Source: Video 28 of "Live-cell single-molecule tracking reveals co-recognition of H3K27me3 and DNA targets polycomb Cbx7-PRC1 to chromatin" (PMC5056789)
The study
The authors tag Cbx proteins, which are subunits of the Polycomb complex PRC1, with HaloTag in living mouse embryonic stem cells. They follow single molecules to ask how these proteins are brought to chromatin, using mutant proteins and knockout cells.

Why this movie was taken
It belongs to the residence-time experiments comparing Cbx7 with its variants. Wild-type (PGK12.1) cells stably express HaloTag-Cbx7 F11A, a point mutant in the chromodomain; this mutation was already known to disrupt chromodomain binding to the histone mark H3K27me3. HaloTag is labelled with the dye Janelia Fluor 549, sparsely enough to see individual molecules as spots (shown here in green). Imaging uses inclined thin illumination at low laser power. Each exposure is 30 ms followed by 170 ms of dark, so one frame every 0.2 s; the printed clock runs from 0.0 to 49.8 s. Single panel. Scale bar 2 µm.

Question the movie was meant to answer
How long do individual molecules of this Cbx7 mutant stay at one place in the nucleus?

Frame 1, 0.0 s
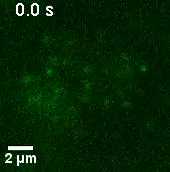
Cbx7 is the chromatin-reading subunit of canonical PRC1, the Polycomb complex that helps keep developmental genes silent in embryonic stem cells. PRC2 deposits H3K27me3, and the aromatic cage of the Cbx7 chromodomain grips that mark. From other work, the chromodomain and the AT-hook-like motif next to it also act together as a DNA-binding unit (PMC5621756), and a C-terminal Cbx box joins Cbx7 to Ring1 and the rest of PRC1. F11A damages the cage, so this movie asks how long the protein still stays put when the H3K27me3 contact is weakened. The Cbx box contact should remain, and probably much of the DNA contact. The cells are wild-type, so the mark and endogenous Cbx7 should both be present.

At this moment, a few mutant molecules appear to be held nearly still: compact HaloTag spots, clearest in two places on opposite sides of the nucleus, stand out because a molecule must barely move during 30 ms to form one. Fainter, broader patches and haze are probably mutant diffusing through the nucleoplasm or lying out of focus, with some autofluorescence. The signals spread across roughly 10 µm, fitting one nucleus, though its edge is indistinct. One frame suggests some binding but gives no residence time; later disappearances could mean unbinding, bleaching or leaving focus.

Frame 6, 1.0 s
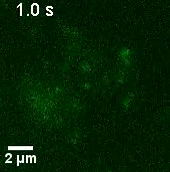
The F11A mutant can still be held at fixed places: signals near the middle of the nucleus and in its lower flank recur within about 0.1 µm in all six exposures of this second, though they flicker in brightness. A third, fainter signal at the inner edge of the haze also returns in every exposure, within about 0.2 µm. A freely diffusing protein should wander on the order of a micrometre between exposures, so these molecules are probably tethered, perhaps through DNA contacts or the rest of PRC1. Replacement by another molecule at the same site is possible but less likely with sparse labelling.

The two bright spots singled out earlier proved less steady. Each shifted or became indistinct within a few exposures and is gone by 1.0 s, so barely moving for 30 ms did not mean lasting binding; unbinding, bleaching or defocus could each explain the loss. A broader signal strengthens near the upper flank from 0.8 s, probably mutant moving locally or slightly out of focus. One second sets only a minimum stay for the persistent molecules.

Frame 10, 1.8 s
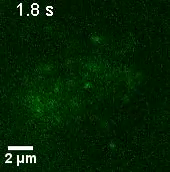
One F11A molecule is still being held near the middle of the nucleus. The central signal noted earlier recurs in every exposure to 1.8 s, staying within roughly 0.1 µm, so its minimum apparent stay is now about 1.8 s. The site brightens again at 1.8 s, which rules out steady fading but could reflect focus, noise or dye blinking. The fainter signal beside the haze has also been there in every exposure since the start, so it is probably a second molecule tethered for at least 1.8 s. Weakening the H3K27me3 contact therefore does not abolish lasting retention, although these frames cannot show which remaining contact holds them.

Other contacts are shorter or loosening. The lower-flank molecule keeps its site until about 1.4 s, then dims and creeps about 0.4 µm by 1.8 s, fitting a slackening tether or a newcomer. The broad signal that strengthened from 0.8 s disperses by 1.2 s, supporting motion or defocus rather than stable binding. Near the lower edge, another molecule appears at nearly one place at 1.4 and 1.6 s, then is lost. New signals at 1.8 s, including an elongated one probably blurred by motion, have no measurable stay yet.

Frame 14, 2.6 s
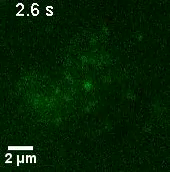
The F11A molecule near the middle of the nucleus is still retained: its HaloTag signal returns in every exposure and stays centred on about the same spot, extending its minimum apparent stay to about 2.6 s. It broadens and brightens at 2.2 s, then tightens again by 2.6 s. The simplest reading is a tethered molecule shifting in focus, or another mutant passing close by, rather than release and rebinding, but a handover between molecules cannot be excluded. The fainter neighbour beside the haze is just as steady: it too recurs in every exposure since the start, also giving at least about 2.6 s.

The molecules that appeared at 1.8 s were not stably held. The one near the lower edge moves roughly 0.6 µm by 2.0 s and is lost by 2.4 s, while the elongated upper signal disperses by 2.2 s, supporting motion. On the opposite flank from the haze, a molecule holds nearly one position from 2.2 to 2.6 s while fading. It lies only about 0.3 µm from where the creeping lower-flank molecule was at 1.8 s, so the two may be one loosely tethered molecule. So far, a few longer stays coexist with many short ones.

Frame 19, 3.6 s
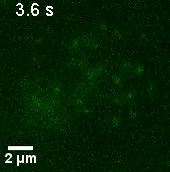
One of the two longest-held F11A molecules may just have let go. The HaloTag signal near the middle of the nucleus dims after 2.6 s but returns at almost the same place through 3.4 s, where it brightens and broadens, then is missing at 3.6 s. If it was one molecule throughout, it stayed at least about 3.4 s. Abrupt loss fits release, but also bleaching, blinking or defocus, and one empty exposure cannot tell these apart.

Three other molecules look tethered. The fainter neighbour beside the haze, present in every exposure from the start, is compact again at 3.6 s, so its minimum stay is now about 3.6 s. One on the flank opposite the haze recurs within roughly 0.1 µm from 2.6 to 3.6 s; it is probably the one I called nearly still at 2.2 s. A third, below the middle, returns in every exposure from 2.4 s within about 0.3 µm. Other mutant molecules remain transient: a broad, bright signal appears above the centre only at 3.2 s, probably diffusing or out of focus.

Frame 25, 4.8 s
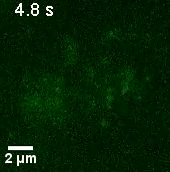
The faint neighbour beside the haze is now the best case for lasting retention of F11A. A weak signal has recurred there in every exposure since the movie began, shifting by no more than about 0.2 µm, so if it is one molecule, it has stayed at least about 4.8 s. Repeated visits by diffusing molecules would be unlikely to hit the same point so regularly, though a handover remains possible.

The molecule on the opposite flank keeps its site from 2.2 to 3.6 s, about 1.4 s. Its signal then broadens and moves about 0.7 µm by 4.0 s, which suggests release followed by local motion, or a newcomer. The molecule below the middle holds until 4.4 s, roughly 2 s in all, then is lost. Higher on the flank, another recurs within about 0.3 µm from 3.8 to 4.2 s and is gone by 4.6 s. Near the middle, signals come and go without a steady compact spot, so the earlier loss looks less like a single blink. From 4.4 s, broad and elongated signals dominate, probably mobile mutant blurring or overlapping out of focus.

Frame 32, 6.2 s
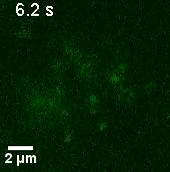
The F11A molecule beside the haze is still being held: its weak HaloTag signal keeps returning within about 0.2 µm of the same point through 6.2 s. Having been there since the first exposure, it has stayed for at least about 6.2 s if it is one molecule, so the mutant can have a long apparent stay despite its damaged chromodomain cage. Its end has not been seen, and a handover remains possible.

Elsewhere, contacts are shorter or looser. Near the middle, a molecule holds one site from 4.8 to 5.2 s and is gone by 5.6 s, through release, bleaching or defocus. In the lower flank, a signal recurs intermittently but shifts by several tenths of a micrometre, so it may be one molecule on mobile chromatin or several brief visitors. Above the centre, a bright signal at 5.8 s appears roughly 1.1 µm away at 6.0 s, then spreads out, which fits diffusing mutant better than binding, whether one molecule or two.

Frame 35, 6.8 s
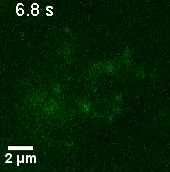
The F11A molecule beside the haze remains bound: its HaloTag signal returns in every exposure within about 0.1 µm. If it is one molecule, present since the start, its minimum stay is now about 6.8 s, with no release seen.

Below the middle, another mutant may be changing from mobile to held. The signal there moves about 0.7 µm by 6.4 s, then about 0.5 µm, then only 0.1 µm by 6.8 s. That slowing would fit a molecule finding a chromatin contact, but separate visitors could produce the same sequence. In the lower flank, a dimming signal creeps about 0.5 µm in small steps, much less than free diffusion would carry it; this favours one loosely held molecule over several brief visitors.

Above the centre, a molecule stays within about 0.2 µm from 6.4 to 6.6 s, then an arc nearly 2 µm long replaces it. Overlap with its neighbour is likelier than one molecule sweeping that far in 30 ms, so release is unproven.

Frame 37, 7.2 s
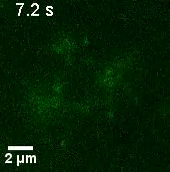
The F11A molecule beside the haze is still held while most of its neighbours remain mobile. Its HaloTag signal recurs within roughly 0.1 µm at 7.0 and 7.2 s, so if it is one molecule, present since the start, its minimum stay is now about 7.2 s.

The molecule below the middle did not settle: its compact signal is gone by 7.0 s, leaving only broad, weak patches, so the slowing I described led at most to a very brief contact. Release, defocus or bleaching could explain the loss.

In the lower nucleus, one signal on the side away from the haze and another near the edge recur, shifting about 0.3 to 0.5 µm per exposure. That is looser than the molecule beside the haze, and could be restrained motion or successive visitors. Above the centre, the arc gives way to a broad patch that looks two-lobed by 7.2 s, supporting overlap. Near the upper edge, an elongated signal becomes a broad patch, probably mobile or out-of-focus mutant.

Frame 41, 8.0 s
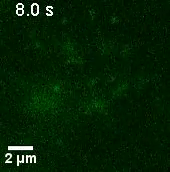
The F11A molecule beside the haze is still held, and its HaloTag signal becomes compact again from 7.6 to 8.0 s while staying within about 0.2 µm. If it is one molecule, present since the start, its minimum stay is now about 8 s. Tightening without displacement fits a tethered molecule moving back into focus, though a handover is still possible.

The other contacts look shorter. The two-lobed signal above the centre breaks up by 7.4 s, then a signal recurs within about 0.3 µm until 7.8 s. By 8.0 s that site is empty, with an elongated signal about 1 µm away. Brief binding followed by release would fit, but so would separate visitors. In the lower nucleus away from the haze, a weak signal moves a few tenths of a micrometre per exposure until 7.8 s, then is lost by unbinding, bleaching or defocus. The upper patch keeps changing shape without forming a steady spot, probably mobile or out-of-focus mutant.

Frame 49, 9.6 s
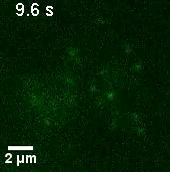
The F11A molecule beside the haze has probably ended its long stay. Its HaloTag signal keeps its place through 9.2 s, is weak but present at 9.4 s, and is gone at 9.6 s. It showed no steady fading beforehand, and a one-step loss is what a single dye would give. If it was one molecule since the first exposure, it stayed at least about 9.4 s. Unbinding would explain the loss, but so would bleaching or defocus, and its arrival was never seen, so this is a lower limit on binding.

On the lower flank away from the haze, another signal recurs from 8.6 to 9.6 s, first shifting about 0.5 µm per exposure, then only about 0.2 to 0.3 µm between 9.4 and 9.6 s. A loosely held molecule being captured is possible, although a second signal nearby at 9.6 s makes its identity uncertain. Below the middle, a broad signal wanders and brightens without tightening before fading, probably mobile or out-of-focus mutant. A compact molecule nearby at 9.6 s has barely moved during its exposure, but its stay cannot yet be measured.

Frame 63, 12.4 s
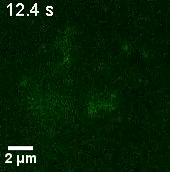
The F11A molecule below the middle, first seen compact at 9.6 s, now shows it is held. Its HaloTag signal keeps its place within about 0.2 µm through 11.0 s, apart from a second lobe at 10.6 s that is probably a neighbour. A dimmer spot recurs within about 0.3 µm to 12.4 s, so its stay is at least 1.4 s and perhaps 2.8 s. From 11.0 s other signals line up beside it, spanning about 2 µm and resolving into three spots at 12.0 s before blurring. Several molecules close together fit better than one travelling along a path. They could mark a Polycomb-rich region, but chance overlap or mobile, out-of-focus mutant is equally possible.

On the lower flank, both signals are lost by 10.6 s, so the capture I suggested was brief at most. On the upper flank away from the haze, a molecule creeps about 0.5 µm from 11.4 to 12.4 s, fitting loose restraint or successive visitors.

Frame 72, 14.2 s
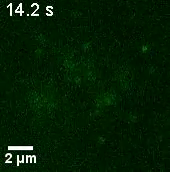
The molecule on the upper flank away from the haze is on the move and is not being held at one site. Its compact HaloTag signal recurs in each exposure, shifting about 0.3 µm per 0.2 s. It runs outward about 1.7 µm by 13.6 s, then turns back and is lost after 14.4 s. Tethered chromatin rarely moves so far in a second, yet freely diffusing Cbx7 should scatter more widely and blur. Mutant in a slow, weakly interacting state would move at about this pace; in wild-type Cbx7 about 40% of molecules were assigned to confined diffusion (PMC5970213). The run is straighter than random steps usually give, so a slow carrier, perhaps a vesicle with trapped dye, or successive visitors also remain possible. It should not count as a residence time.

Below the middle, the aligned signals collapse into a broad patch, brightest around 12.8 to 13.2 s, which then changes shape and shifts by about 1 µm. At the edge of this patch, weak signal still returns in most exposures within about 0.3 µm of the held molecule's site. That molecule may therefore remain, though the patch could supply the signal. Near the middle and lower edge, F11A molecules appear only briefly, with successive signals 0.5 to 0.7 µm apart, fitting mostly mobile protein.

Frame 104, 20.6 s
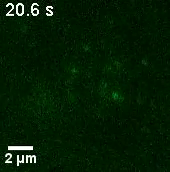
An F11A molecule is held for seconds below the middle, on the side away from the haze. Its HaloTag spot is in place in every exposure from 15.2 to 20.6 s, within about 0.3 µm, so if it is one molecule its minimum stay is about 5.4 s. This is the same site where a molecule settled at 9.6 s. Weak signal also returned there in most exposures between, so a single molecule would have stayed about 11 s. Because the signal was faint beside the broad patch until about 15 s, rebinding at one site or a handover is equally possible. Its brightening and second lobe at 20.6 s could reflect better focus or a neighbour joining it.

A second mutant nearby, lower in the nucleus, returns in every exposure from 15.0 to 18.8 s but shifts by up to about 0.4 µm each time. Loose tethering for nearly 4 s would fit, as would successive visitors; from 19.0 s it drifts away. Above the centre, bright signals at 15.2 and 17.4 s are gone by the next exposure, so these are mobile mutant. From 19.4 s a compact molecule there keeps its place to 20.6 s and may be held. The upper-flank traveller can no longer be followed.

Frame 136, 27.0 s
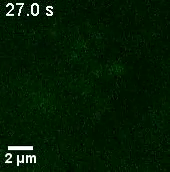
The F11A molecule below the middle, on the side away from the haze, has probably ended its stay. Its HaloTag signal is in place at 21.6 s, fades from 21.8 s and is near background by 22.4 to 22.8 s. If it is the molecule followed since 15.2 s, it stayed about 7 s; if since 9.6 s, about 12.6 s. Signals return within about 0.3 µm at 23.6 to 23.8 s and at 24.4 s, which could be blinking, a return into focus, rebinding or newcomers. None remains by 27.0 s.

Above the centre, the mutant that settled at 19.4 s holds its place within about 0.3 µm in every exposure to 22.2 s, then vanishes in one step. That is a stay of about 2.8 s, ended by release or bleaching; at 22.8 s the nearest compact signals lie 0.7 µm or more away. Later, a broad signal in the upper half shifts by about 1 µm or more between looks, fitting mobile mutant.

By 27.0 s compact spots are scarce, about three per exposure against about 22 at the start, and the haze has dimmed steadily. Bleaching probably contributes, so many disappearances may not be unbinding.

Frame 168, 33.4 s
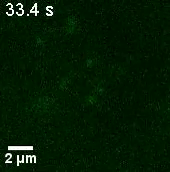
The F11A pool is not exhausted: HaloTag spots are sparsest, about three or four per exposure, from about 27 to 29.8 s, then rise to about five to seven from 30 s. The scarcity I linked to bleaching was therefore partly temporary, probably because unbleached molecules keep entering the thin illuminated layer or their dyes recover from dark states. Even so, spots remain only about a quarter as many as at the start and the haze does not recover, so bleaching has removed much of the visible pool.

Most newcomers look mobile. In the upper half, a broad patch at 30.2 s gives way to a cluster of broad signals at 31.2 s, largely dispersed by 32.4 s. Near the middle, a compact molecule at 31.2 s and another signal about 0.7 µm away at 32.4 s leave no clear successor at 33.4 s. Several spots new at 33.4 s have no measurable stay yet.

One site on the flank away from the haze is revisited but not clearly held. Signal returns there within about 0.4 µm several times between 26.6 and 30.6 s, yet it is weak or absent in more than half of the exposures between. Successive visitors fit better than one steadily tethered molecule, though blinking or drift in focus is possible.

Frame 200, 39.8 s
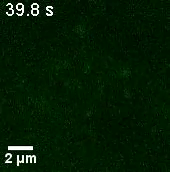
Most visible F11A molecules now show no stay long enough to follow; even exposure by exposure, none keeps one place for much more than a second. The longest contact is near the upper edge, where a bright molecule recurs from 33.6 to 34.6 s, shifting up to about 0.4 µm between exposures, and is gone at 34.8 s. That fits loose restraint or slow motion better than firm tethering. Compact HaloTag signals at 36.6 and 38.8 s mostly lack a successor at the same place, and the newcomers of 33.4 s leave no clear steady spot. This fits freely diffusing protein with brief contacts, although bleaching and defocus would look similar.

On the flank away from the haze, signals recur until 36.6 s but mostly shift by about 0.5 µm, so they do not strengthen the case for one tethered molecule there. At 36.6 s, a row of signals about 3 µm long reaches inward from that flank and has broken up by the next exposure, probably several mobile molecules rather than a stable Polycomb-rich structure.

By 39.8 s only faint signals remain. Spots number about five or six per exposure, well below the start, so bleaching has thinned the labelled pool, but new molecules still appear.

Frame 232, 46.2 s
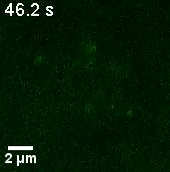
The F11A mutant is still mostly mobile, with contacts of about a second at most. Near the upper edge, signal is present in only about a third of exposures from 39.8 to 42.0 s, so that site looks visited rather than held. A compact molecule recurs there from about 42.0 to 42.6 s within about 0.4 µm, then signal lies about 0.6 µm away at 43.0 s. Above the centre, another molecule recurs from 39.8 to 40.8 s while creeping about 0.5 µm. On the lower flank away from the haze, a molecule keeps its place within about 0.3 µm from 45.6 to 46.2 s, a possible brief binding event. The compact signal on the opposite flank at 46.2 s lies about 0.6 µm from its nearest predecessor, too far to count.

Elsewhere, molecules cluster beside the middle at 42.0 s, and a broad band about 2.5 µm long forms there at 45.2 s, then vanishes within a second. Several diffusing or out-of-focus molecules fit better than a Polycomb-rich site, which should persist. These arrivals show the labelled pool was thinned but not exhausted at 39.8 s.

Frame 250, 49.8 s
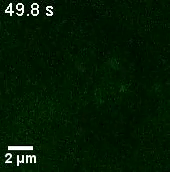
The F11A mutant ends the movie as it has mostly behaved: mobile, with contacts that seldom outlast a second. The molecule on the flank away from the haze keeps its site until 46.6 s, about 1 s in all, then signal appears about 0.5 µm away; the one on the opposite flank is gone by 46.4 s. By 46.8 s broad HaloTag signals occupy the middle, probably moving or out-of-focus mutant. Below the middle, a broad signal at 48.0 s tightens about 0.4 µm away at 48.4 to 48.6 s, as if a molecule were captured, but it has left that site by 48.8 s. Near the centre, a spot recurs from 48.6 to 49.4 s with shifts of up to about 0.5 µm, then is lost. Release, bleaching or defocus could end either. Fresh spots at 48.6 s show that some labelled molecules remain, though far fewer than at the start.

Across the movie, a few apparent stays of about 2 to 9 s, and perhaps one near 12 s, stand out from many brief ones. So the damaged chromodomain does not prevent retention, probably because DNA or PRC1 contacts remain. Whether F11A shortens binding needs wild-type tracks and a bleaching correction.

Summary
Cbx7 brings canonical PRC1 to chromatin, partly through a chromodomain that grips H3K27me3. From other work, the chromodomain and its AT-hook-like neighbour also bind DNA (PMC5621756), and a separate Cbx box joins PRC1; F11A should spare the latter and probably much of the DNA contact. Here most visible F11A molecules look mobile: HaloTag spots shift, blur or vanish within about a second. A few seem held. One near the middle kept its place from 0.0 to 3.4 s. Another, beside the haze, was there in every exposure from 0.0 to 9.4 s and gone at 9.6 s. A third site, below the middle, was occupied almost without a break from 9.6 to 22.2 s, weakly at 12.6 to 15.0 s. A fourth, above the centre, held from 19.4 to 22.2 s. Spots fell from about 22 per exposure to about three near 27 s, then recovered only to about five or six, so bleaching thinned the pool while some molecules kept arriving or left dark states. Retention therefore survives the cage mutation in a minority of visible molecules, probably through DNA or PRC1 contacts, but the movie cannot show which.

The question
Partly answered. Most F11A molecules stay at one place for less than about a second; several stay 1 to 3 s, and a few longer. The best case is the molecule beside the haze, at least 9.4 s and already present when filming began. The site below the middle gives about 7 s (15.2 to 22.2 s), or 12.6 s if one molecule stayed from 9.6 s; the central one gives 3.4 s. These are apparent stays: handovers could lengthen them, and bleaching, blinking or defocus could shorten them. The haze halves in roughly 13 s, so bleaching is as fast as the longest stays. One wild-type Cbx7 cell filmed the same way shows more long stays (29 tracks of 4 s or more, against 2 here, counted identically). But one cell lacking the chromodomain altogether shows 10, so cell-to-cell and labelling differences could explain such gaps. Many corrected cells are needed to say whether F11A shortens binding.

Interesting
1. F11A shows many brief contacts and a few lasting ones. Two binding modes are possible, such as searching contacts and PRC1-supported retention. In other ES cells, loss of H3K27me3 lowered how often canonical PRC1 bound but not how stably (PMC7873255), which fits long stays surviving in this mutant. Confidence is low to moderate, given so few events. Fit bleaching-corrected stays and binding frequency from many cells, then repeat with added DNA-contact or Cbx-box mutations and in Ring1a/b or Eed knockouts.

2. A compact signal on the upper flank moved outward about 1.7 µm from 12.4 to 13.6 s, then turned back. It could be slowly diffusing mutant, a vesicle carrying dye, autofluorescence or successive molecules. I am fairly confident that it was not a molecule fixed to chromatin, but unsure of its identity. Mark the nuclear envelope and image dye-treated cells lacking HaloTag.

3. The haze stays on one side and fades smoothly, to about a fifth of its starting excess by 28 s. Bleaching of out-of-focus mutant fits best, but autofluorescence or a locally enriched pool is possible. Enrichment is only a guess. Compare unlabelled cells, and co-image DNA and Ring1b through the nuclear depth.

